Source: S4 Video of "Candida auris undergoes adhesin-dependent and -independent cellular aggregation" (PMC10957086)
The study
The authors grow C. auris strains in different media or with low doses of echinocandin antifungal drugs, compare the multicellular groups that form, and test how they relate to genes, virulence and immune cells.

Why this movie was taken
It is one of a set in which yeast grown in different ways is put together with macrophages. Here wild-type strain UACa20 (clade III) was grown beforehand in RPMI-1640 with 0.075 mg/L micafungin (and DMSO carrier), washed, and added at MOI 1:3 to human macrophages derived from THP-1 monocytes, in CO2-independent medium. The authors call the yeast groups grown this way "clusters"; each counted as one unit. Single panel: differential interference contrast (grey) overlaid with red fluorescence. Red is propidium iodide, marking dead macrophages and dead yeast. Spinning disk confocal microscope; stated as one image every 3 min for 2 h, but the file has about 50 distinct frames, so the exact span is unsure. No clock is printed. Scale bar 15 µm.

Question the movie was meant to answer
What happens between the macrophages and the yeast over time, and what does each do?

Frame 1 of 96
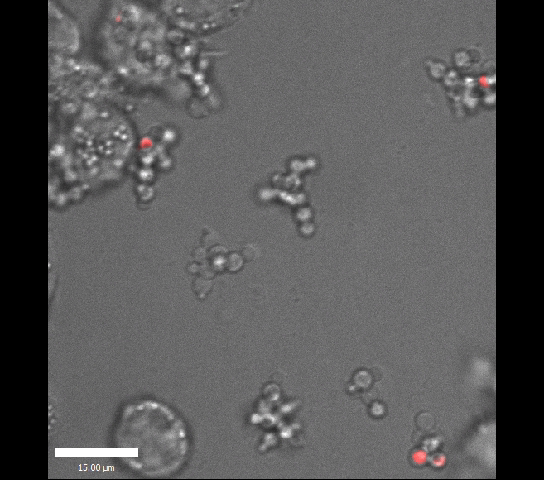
Human THP-1 macrophages, professional phagocytes, are sharing a dish with *Candida auris* that grew as clusters under low-dose micafungin. Micafungin inhibits β-1,3-glucan synthase, so the yeast probably stay joined because daughter cells fail to separate cleanly after budding; the branched chains of roughly 3 µm cells fit that idea. Macrophages normally bind fungal wall sugars through receptors such as Dectin-1, then push actin-driven membrane around the particle and seal it into a phagosome. The experiment tests whether they can do this when one unit is an irregular cluster about 10–13 µm across, nearly as wide as the rounded macrophage lying apart from the others (about 13 µm).

At the start, most clusters lie free, while one abuts a granular, vesicle-rich macrophage and another touches its neighbour. Contact alone does not show binding, and neither cluster is clearly enclosed. The macrophages largely exclude propidium iodide, so their membranes appear intact; a tiny spot over one of them has an uncertain source. A few yeast are stained, including one at the macrophage contact. Others are stained in clusters not visibly touching a macrophage, so some death probably preceded the encounter, perhaps from drug or handling. Their unstained partners exclude the dye but are not thereby proven healthy.

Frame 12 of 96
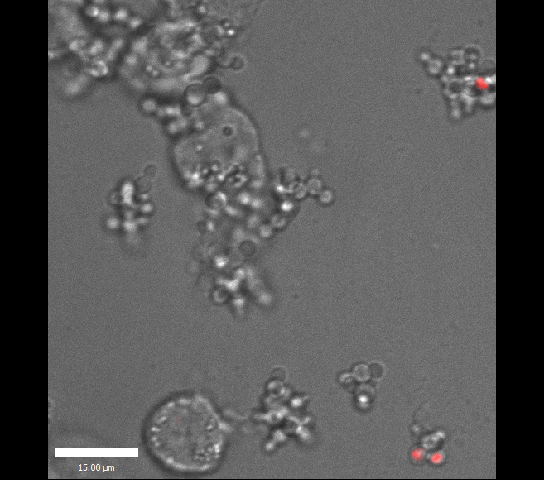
The macrophage beside the stained cluster has switched from resting against yeast to actively hunting it. It first spread a broad, thin, organelle-poor sheet around that cluster, probably an actin-driven lamella, then stretched behind a smooth leading front to a second cluster more than 10 µm away. Its body followed, and it now also covers part of a third, though yeast chains still project beyond its edge, so complete engulfment is not shown.

As its rear retracted, a branched cluster was left outside. That cluster had trailed from the cell, but whether it was merely attached or partly enclosed and released is unclear. The stained yeast's signal vanished during the first advance; focus, movement or dye loss could each explain this.

The solitary macrophage shifted about 6 µm, ruffled, and now extends a thin protrusion toward its neighbouring cluster. Chemotaxis is plausible but unproven. Neither macrophage has become propidium iodide-positive, so handling clusters has not yet visibly broken their membranes.

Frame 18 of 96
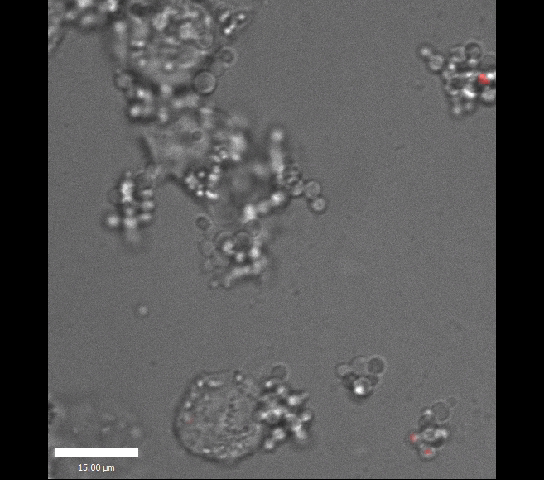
The solitary macrophage has moved from probing a cluster to pressing against it. Its thin protrusion was followed by a ruffled front and then a briefly elongated body, which rounded up beside the yeast after advancing about 6 µm. The cluster barely moved, so the macrophage came to its target instead of reeling it in. This strengthens the case for directed migration, though one encounter cannot prove chemotaxis. Its edge meets or overlaps the nearest yeast while the other branches project freely, so this is contact, perhaps an early phagocytic cup.

The hunting macrophage has lost its smooth, rounded front and is stretched between clusters. Its concave edges suggest cortical tension between adhesion points, and a new projection reaches a previously separate cluster alongside it. The cluster at its opposite end shifted several micrometres toward the body, probably pulled by attachment, yet yeast chains remain exposed.

The solitary cell's faint propidium iodide spot travels with it but stays punctate, unlike the nuclear staining expected after membrane rupture. In a free cluster nearby, two stained yeast lost over 80% of their signal as the cluster turned. Dead yeast do not recover, so bleaching, focus or dye loss is hiding deaths already recorded.

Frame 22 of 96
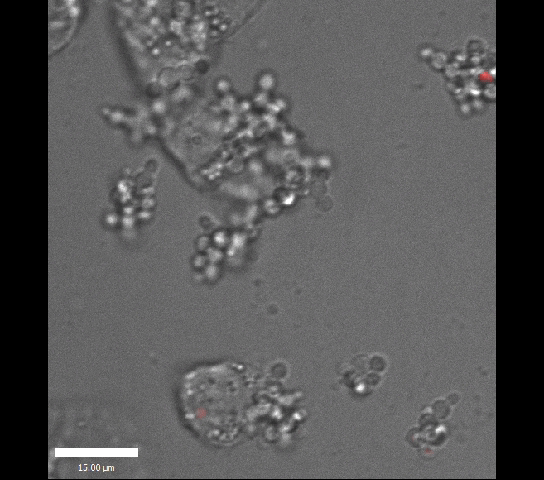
The hunting macrophage is now consolidating its grip instead of reaching farther. It withdrew the projection from the cluster alongside it, and that cluster stayed in place, so the contact was brief or weak. The cell's edge there then became smooth and straight, consistent with contraction of its actomyosin cortex. Yeast chains on its far side have swung and crowded against the body, probably dragged by adhesion, while the trailing cluster turned but remains outside. Many branches still project, so binding and pulling are outpacing complete engulfment.

The macrophage behind it has stretched toward the same yeast, and now meets or overlaps the hunter. Large round yeast lie over its margin, but whether they are internalized is unclear.

The solitary macrophage has drawn in its rear and become more compact, with its front overlapping the nearest yeast slightly more. Its propidium iodide spot has enlarged to nearly 2 µm but remains localized; ingested dead material or a focus change is likelier than membrane rupture.

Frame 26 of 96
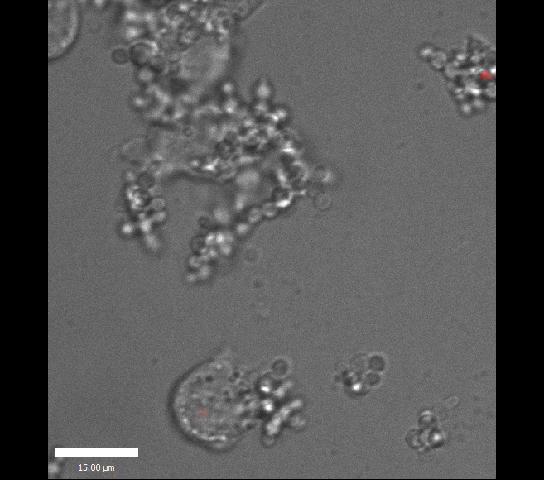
The hunting macrophage has resumed searching and is gripping yeast on several fronts. Its smooth flank spread into a thin, organelle-poor sheet that reached the cluster alongside it, so the contact I called brief or weak has been renewed. That cluster turned and slid about 3 µm sideways while untouched clusters shifted by about 1 µm or less, but it began moving while a gap still separated it from the cell. Traction by the sheet is therefore possible, not shown. The cell's margin now arches between this cluster and the opposite one, where a yeast chain has straightened, perhaps under tension. The chain holds, consistent with firm links between cells, and much of it remains exposed.

The trailing cluster has swung in between the hunter and the macrophage behind it, though who pulled it is unclear. That second cell's margin withdrew, leaving at least one large round yeast exposed beside it, so that yeast was not internalized.

The solitary macrophage ruffled, then broadened into a half-moon against its cluster, whose branches turned. Nearby yeast look more overlapped, consistent with a developing phagocytic cup. Its propidium iodide spot faded but stayed punctate, arguing further against membrane rupture.

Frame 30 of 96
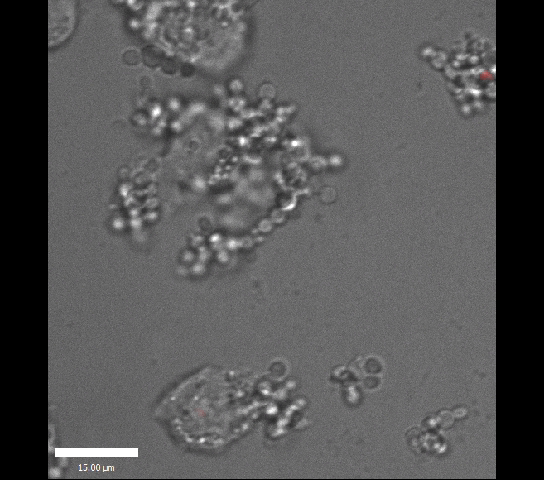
The hunting macrophage has separated from its neighbour and is spreading around its own yeast. A clear gap opened between the two cells. The trailing cluster stayed at the hunter's corner, so the hunter probably has the stronger hold on it. Its sheet first pulled back from the cluster alongside, leaving a taut edge, then spread again and filled the bay toward the opposite chain. The cluster alongside slid about 3 µm back the way it had come, so whatever displaced it had no lasting hold. The opposite chain now bows outward by about 2 µm without breaking, probably pushed by the advancing cell, yet most branches remain exposed. A round body about 2 µm wide inside the hunter could be a vacuole or a captured yeast.

The neighbour has rounded into a smooth lobe, with a row of large yeast along its margin, still not enclosed.

The solitary macrophage has stretched between its cluster and a newly pointed rear, without clearly engulfing more yeast. Its propidium iodide spot is fainter, and no macrophage shows nuclear staining. Untouched clusters also turned, so rotation alone, which I had read as pulling, is weak evidence of it.

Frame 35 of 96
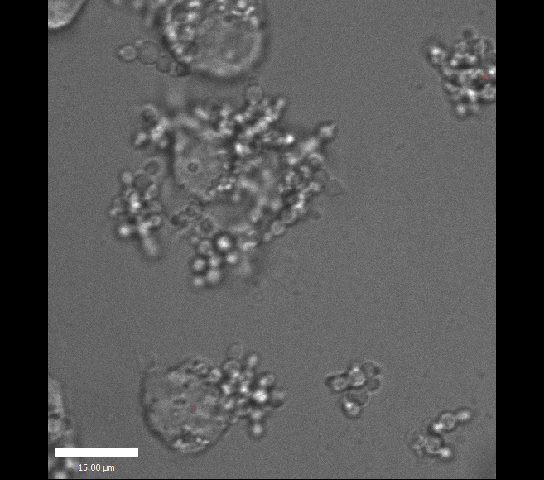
The solitary macrophage now has enough grip to haul its cluster. It rounded up from its stretched shape and backed off about 3 µm, and the yeast followed by 4–5 µm, mostly in one quick step, while unattached clusters nearby barely moved. This supports adhesion with actomyosin traction better than rotation alone did, but the branches remain exposed.

The hunting macrophage has contracted on one flank, leaving a smooth, straight edge retreating from the cluster alongside. On the far side it probably sends a thin, pointed sheet past the yeast chains, which still project. Its 2 µm round body sits in a smooth, granule-free area about 10 µm wide, so it is more likely a nucleolus in the nucleus than the vacuole or captured yeast I suggested.

The neighbour moved away, leaving most of its yeast row behind.

Propidium iodide signals in the solitary cell and a distant cluster vanished together and returned, so such fading is probably an imaging effect. No macrophage shows nuclear staining.

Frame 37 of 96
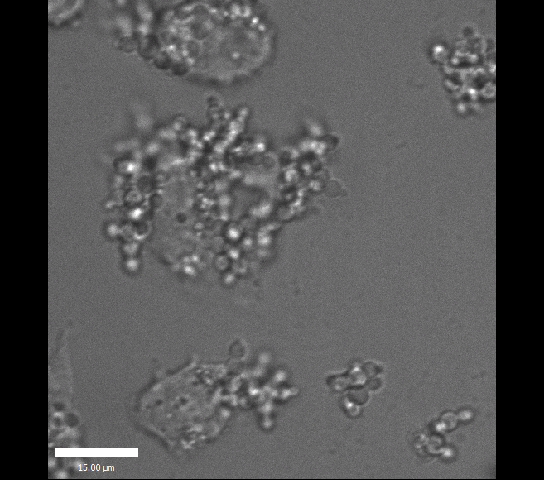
The hunting macrophage has swung from contraction back into fast advance, filling the bay between the cluster alongside it and the yeast opposite. Its presumed nucleolus moved about 9 µm into the bay with the surrounding smooth area, and granules now lie near the new front. The cell has therefore relocated its body, not just spread a thin sheet, and this supports reading that area as the nucleus. The cluster opposite shifted about 3–4 µm aside, probably pushed, while chains at the rear swung several micrometres sideways. Many branches still project, so engulfment is no closer to complete.

The solitary macrophage became angular with concave edges, consistent with tension between adhesions. Its cluster moved about 2 µm outward but stayed in contact, so the earlier haul has partly reversed.

The neighbour broadened back against its yeast row, and a macrophage near the solitary cell raised a thin sheet. Propidium iodide spots again vanished together from the solitary cell and distant cluster, favouring an imaging effect over a biological change.

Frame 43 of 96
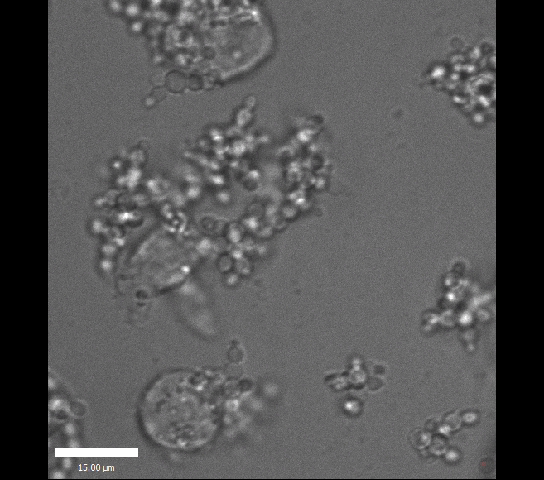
The hunting macrophage has thrown its body out of the yeast pile, and its chains stayed outside. It first drew into a thick, smooth lobe almost free of granules, then surged about 10 µm away from the clusters as vesicles crowded into the tip. This looks more like pressure-driven cytoplasmic flow behind a contracting cortex than thin lamellar spreading. It has since shortened and sent out a second, out-of-focus lobe toward the solitary macrophage. The branched yeast are splayed around its rear, so reaching several clusters has still not led to wrapping them.

The solitary macrophage lost its corners and became a smooth sphere about 15 µm across, probably by releasing substrate adhesions under cortical tension. Its cluster came inward and tilted out of focus, so attachment holds but uptake is uncertain.

Large yeast remain exposed on the neighbour. Propidium iodide in the distant cluster and the solitary cell flickered near the detection limit, then disappeared from both. None of the yeast stained at the start is now detectable, so although no macrophage shows nuclear staining, its absence has become weaker evidence of intact membranes.

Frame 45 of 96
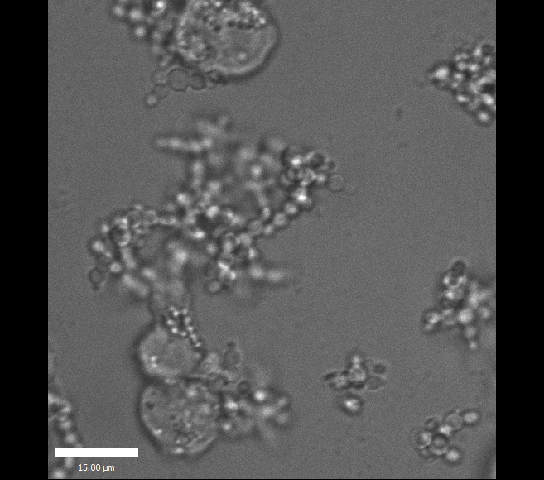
The hunting macrophage has pushed on out of the yeast pile and run into the solitary macrophage. Its leading lobe, now about 10 µm wide and nearly granule-free, presses against its neighbour, whose rounded edge has flattened there. A visible border still separates the two, so this is contact, not fusion. The earlier out-of-focus lobe probably led the way. Dense granules that sat among the yeast now bunch behind the lobe, in a neck about 7 µm wide leading back to the pile. That arrangement fits cytoplasm being squeezed forward by a contracting rear.

Much of the pile swung and tilted out of focus, from branches beside that rear to the group farthest from the lobe, while the long chain on one flank barely moved. The hunter therefore probably still drags part of the pile, yet its branches splay outside the cell, so movement continues without engulfment. The solitary cell's cluster is also still exposed. Neither macrophage shows propidium iodide-stained nuclei, so this extreme deformation has not visibly ruptured them.

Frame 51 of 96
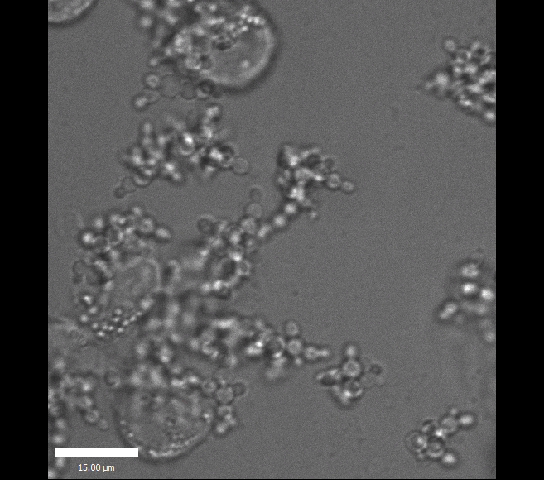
The hunting macrophage has reversed course. Its lobe slid off the solitary macrophage and swung sideways, then flattened into a broad, faint-edged sheet reaching toward another cluster. The body next retreated among the yeast: a smooth, rounded area, probably holding the nucleus, now lies there with the granules bunched behind it. Crowding makes the cell's identity likely, not certain. Pressing against another macrophage therefore led to neither fusion nor lasting attachment, and contact may have redirected it.

This back-and-forth traction is pulling the gathered pile apart. One branched group was left behind across a gap of several micrometres, while another appears to have swung toward the solitary cell. These may be originally separate clusters losing contact, so broken links between yeast are not shown; the chain on the far side still holds.

Yeast now overlap the solitary macrophage's margin, but overlap is not uptake, and the neighbour's yeast row remains exposed. No macrophage shows propidium iodide-stained nuclei.

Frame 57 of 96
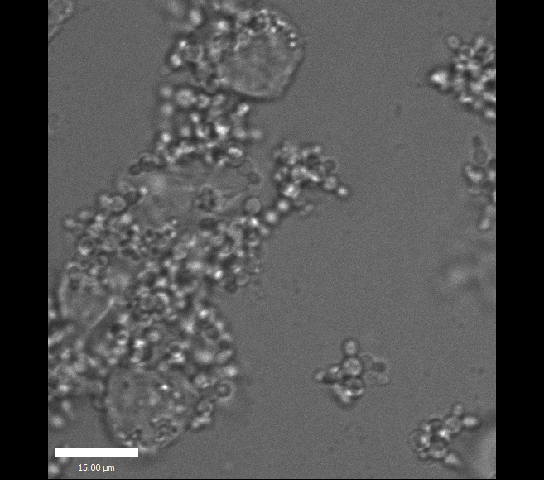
The macrophages are gathering the scattered clusters into one packed mass. The hunting macrophage kept reversing: its smooth, probably nucleus-containing region moved about 10 µm toward the branched group it had left behind, with granules trailing, then spread into a thin sheet that closed the gap. That group shifted about 4 µm in a late, quick step and now lies packed against the neighbour, pushed by the hunter or pulled by the neighbour.

Meanwhile the long branch projecting from the lower pile swung in by more than 10 µm and packed into a dome against the solitary macrophage. Nearby free clusters barely moved, so adhesion and traction are likely. Yeast remain recognizable around the cells, and crowding hides whether any are enclosed. The chain on the far side still holds.

A smooth lobe beside the pile grew as the hunter left, so the broad sheet I assigned to the hunter may belong to another macrophage. No nucleus shows propidium iodide.

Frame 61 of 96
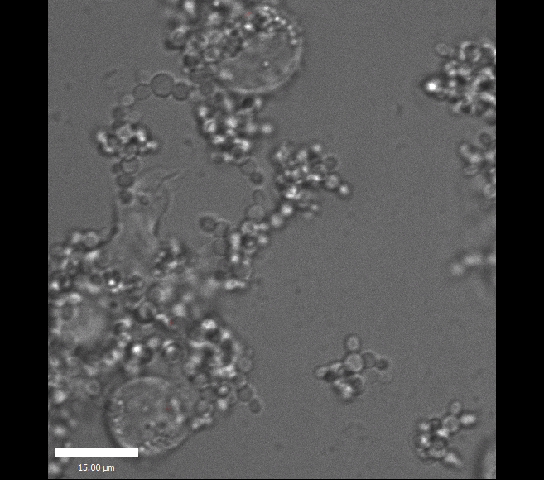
The packed mass has come apart again, this time opened up along yeast chains that hold under the pull. The hunting macrophage first withdrew its sheet from the bay between the clusters, leaving it empty, and pushed out along the far side. That sheet then narrowed into a tapering process with concave edges, consistent with tension between adhesions.

In the later step, a branched group swung about 10 µm out of the neighbour's pile. A chain of yeast now arcs from the neighbour through this group to the hunter's process, so the two macrophages may be pulling opposite ends. Intact links fit the incomplete daughter separation I proposed, and show why a macrophage cannot easily take a bite-sized piece.

Yeast exposed where the sheet withdrew show that its overlap was not stable uptake. My earlier reading of gathering therefore describes only a passing state.

The solitary macrophage stays round, with yeast still outside it. Propidium iodide remains in faint points, with no nuclear staining.

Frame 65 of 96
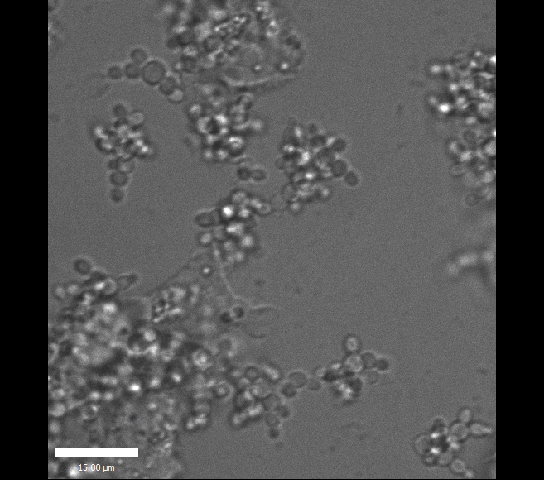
The hunting macrophage has let go of the arc of yeast and redirected its front to the yeast across the bay. Its tapering process withdrew completely, while a smooth, rounded lobe swelled against the lower end of the long chain there. That lobe then flattened into a thin, angular sheet anchored on the yeast, with concave edges and slender extensions, probably switching from pressure-driven bulging to actin-based spreading. Meanwhile the chain stopped being a straight link. Its lower group slid about 5 µm toward the neighbour's yeast and its upper group turned, leaving only a couple of pale yeast between them. Pushing and pulling by the macrophage is the likely cause, though turning could hide intact links.

The branched group it released barely moved and now stands free, with a gap of several micrometres from the neighbour's chain. The arc I described as holding under pull has therefore separated there: either a link broke or two clusters were only touching, so it is poor evidence for intact links.

The solitary macrophage lost its sharp round outline, probably by spreading or leaving focus. Yeast beside it swung outward about 10 µm to meet a free, stationary cluster. The neighbour flattened from a dome to an angular, ruffled edge. The last faint propidium iodide points have gone, so unstained nuclei say little about rupture. Yeast branches remain outside all three cells, so uptake has not visibly advanced.

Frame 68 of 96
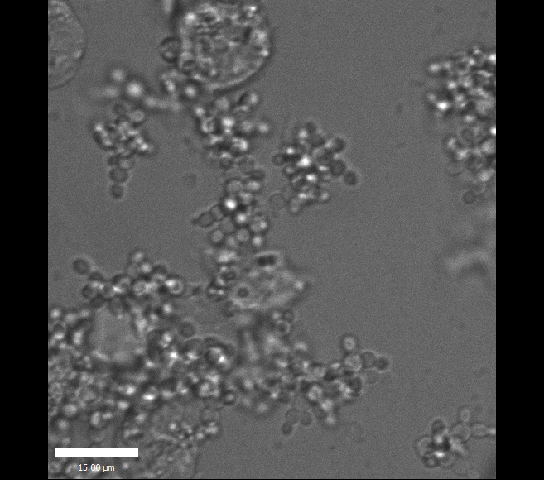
The hunting macrophage has followed its front into the bay, bringing its body up against the cluster there. The thin sheet first thickened into a curved lobe sliding under the yeast. It then contracted into an angular body about 14 µm wide, with a small dark round structure, possibly the nucleolus, inside. Granules moved about 9 µm and bunch behind it, beside a thin strand leading back to the pile, probably the tail. The target cluster shifted only 1–2 µm and its branches remain exposed, so this is again migration onto yeast rather than engulfment.

In the pile it left, a chain stands clear around a smooth, granule-free area, possibly part of another macrophage. Yeast on the pile's far side have crowded against the previously stationary free cluster.

The neighbour pulled in its ruffled edge by about 6 µm and rounded up, consistent with cortical contraction. Its chain swung toward the free cluster, then tilted out of focus, still outside the cell. Another macrophage is entering beyond it. No propidium iodide-stained nucleus is visible.

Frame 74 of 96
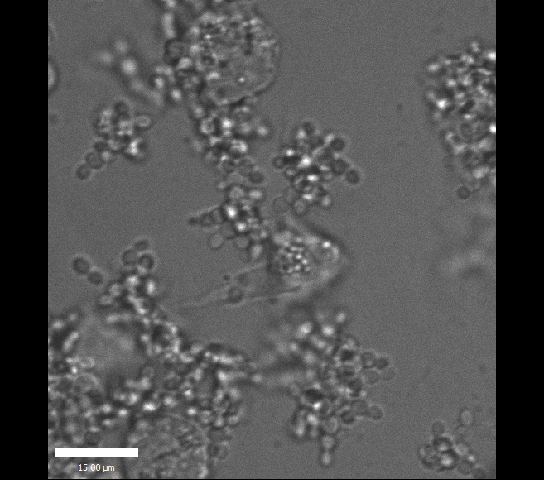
The hunting macrophage has settled into a clear front-to-rear polarity and is leaving the pile. It first threw a thin sheet toward the branched cluster below it, with concave edges between anchor points, then withdrew it and rounded up. It has now refanned into a wide, smooth front, with refractile vesicles gathered in a body displaced about 8 µm. Actin probably drives the front while contraction drags the long, tapering tail, whose rear attachments release slowly.

A yeast-sized body, about 2.6 µm, travels within the tail's outline, following the cell by about 6 µm in the latest step. It may be a single yeast that was captured or stuck to the surface; if internalized, it would suggest that loose cells are manageable where clusters are not.

The pile's chain, which ended near the tail, has swung back and folded, perhaps released from its pull. The branched cluster now stands farther from the pile. The cluster ahead barely moved and remains exposed. No nucleus shows propidium iodide.

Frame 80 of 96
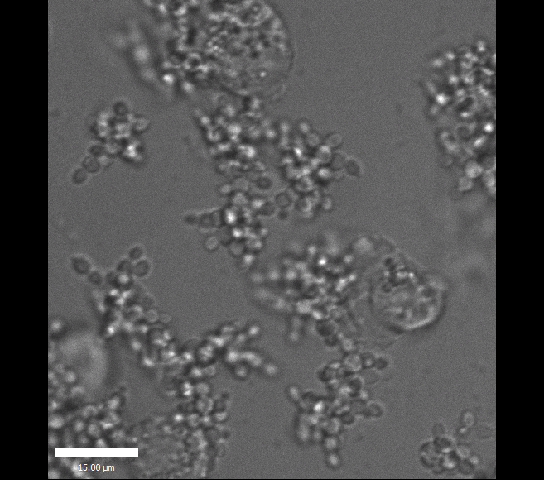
The hunting macrophage has abandoned its polarized crawl and pulled on two clusters in turn. It first drew in its tail and rounded into a smooth lobe with a probable nucleolus, while the cluster ahead, quiet until then, stretched about 4 µm down to meet it. One image later that cluster had sprung back upright, so the grip was brief, and the recoil fits elastic links between its yeast. The cell then threw ragged projections into open space and turned away from them, ending about 20 µm from where it began, mostly in the last two steps.

Its rear now holds the branched cluster from which it had earlier withdrawn a sheet. That cluster's upper branches swung about 9 µm toward the cell while the lower half barely moved, leaving a narrow neck of yeast between them. Adhesion plus contractile traction probably drew the branches over, and the neck may contain intact links. A thin sheet spreads between the round body and these yeast, perhaps starting to wrap them, but many remain outside.

The yeast-sized body in the tail stood exposed when the tail shrank, then followed the cell, so surface attachment now seems likelier than uptake. The lower pile has loosened, with branches splaying into the space. Macrophage nuclei are unstained, but with no stained yeast left as a reference this is weak evidence of survival.

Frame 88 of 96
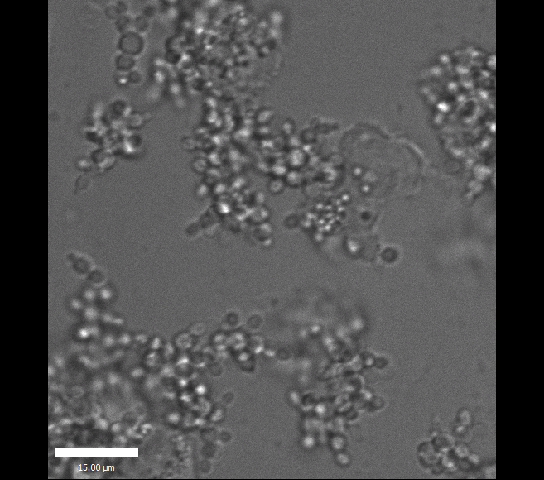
The hunting macrophage has let go of the cluster it was hauling and crawled to the next one. It first flattened into a broad, thin sheet over the yeast, the nearest it came to wrapping them. In one fast step it then pulled free, moving its granules well over 10 µm, while the yeast dropped back, out of focus, onto the lower half of their cluster. The sheet I read as possible early wrapping was therefore reversible adhesion. The cell next drew into a smooth lobe and refanned into a wide front beside the upper cluster, now packed against the adjoining chain. At least one yeast rides exposed on its tail, supporting surface attachment.

In the lower pile, a branch swung about 5 µm from two yeast at its tip, which stayed put, then returned. A link broke, or the pair was merely touching; nearby macrophage traction is a plausible cause.

The neighbour lost its smooth dome, with yeast still outside. No macrophage shows nuclear propidium iodide.

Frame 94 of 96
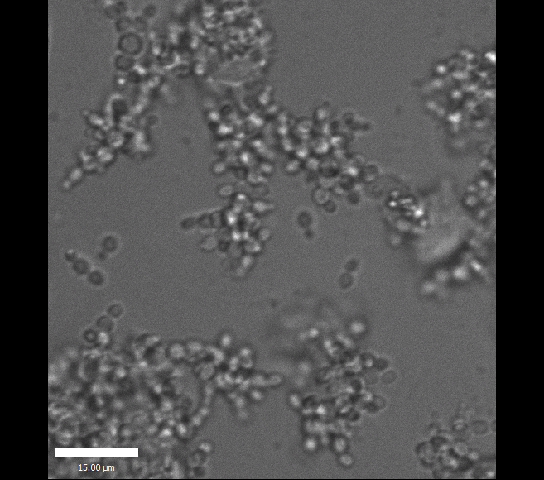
The hunting macrophage has dropped its yeast again and crossed to the pile beyond. It first contracted its fan into two thick lobes, the smooth one leading, then rounded up. It next threw an angular, out-of-focus sheet against yeast there, carrying its granules about 15 µm from their starting point. Cortical contraction followed by renewed actin-driven spreading probably explains that sequence.

Its tail yeast were left exposed as the rear retracted, and one budding yeast beside the granules stayed behind. This settles against uptake of those riders and weakens my idea that loose cells are easily captured.

The neighbour rounded into a smooth sphere, opening a gap to the cluster below, then flattened and extended back toward it. In the lower pile, a branch folded in while its tip yeast stayed put, confirming separation there. Several pairs and short chains now lie free; macrophage traction may have freed some, though drift is possible. Clusters remain largely outside, and no macrophage nucleus shows propidium iodide.

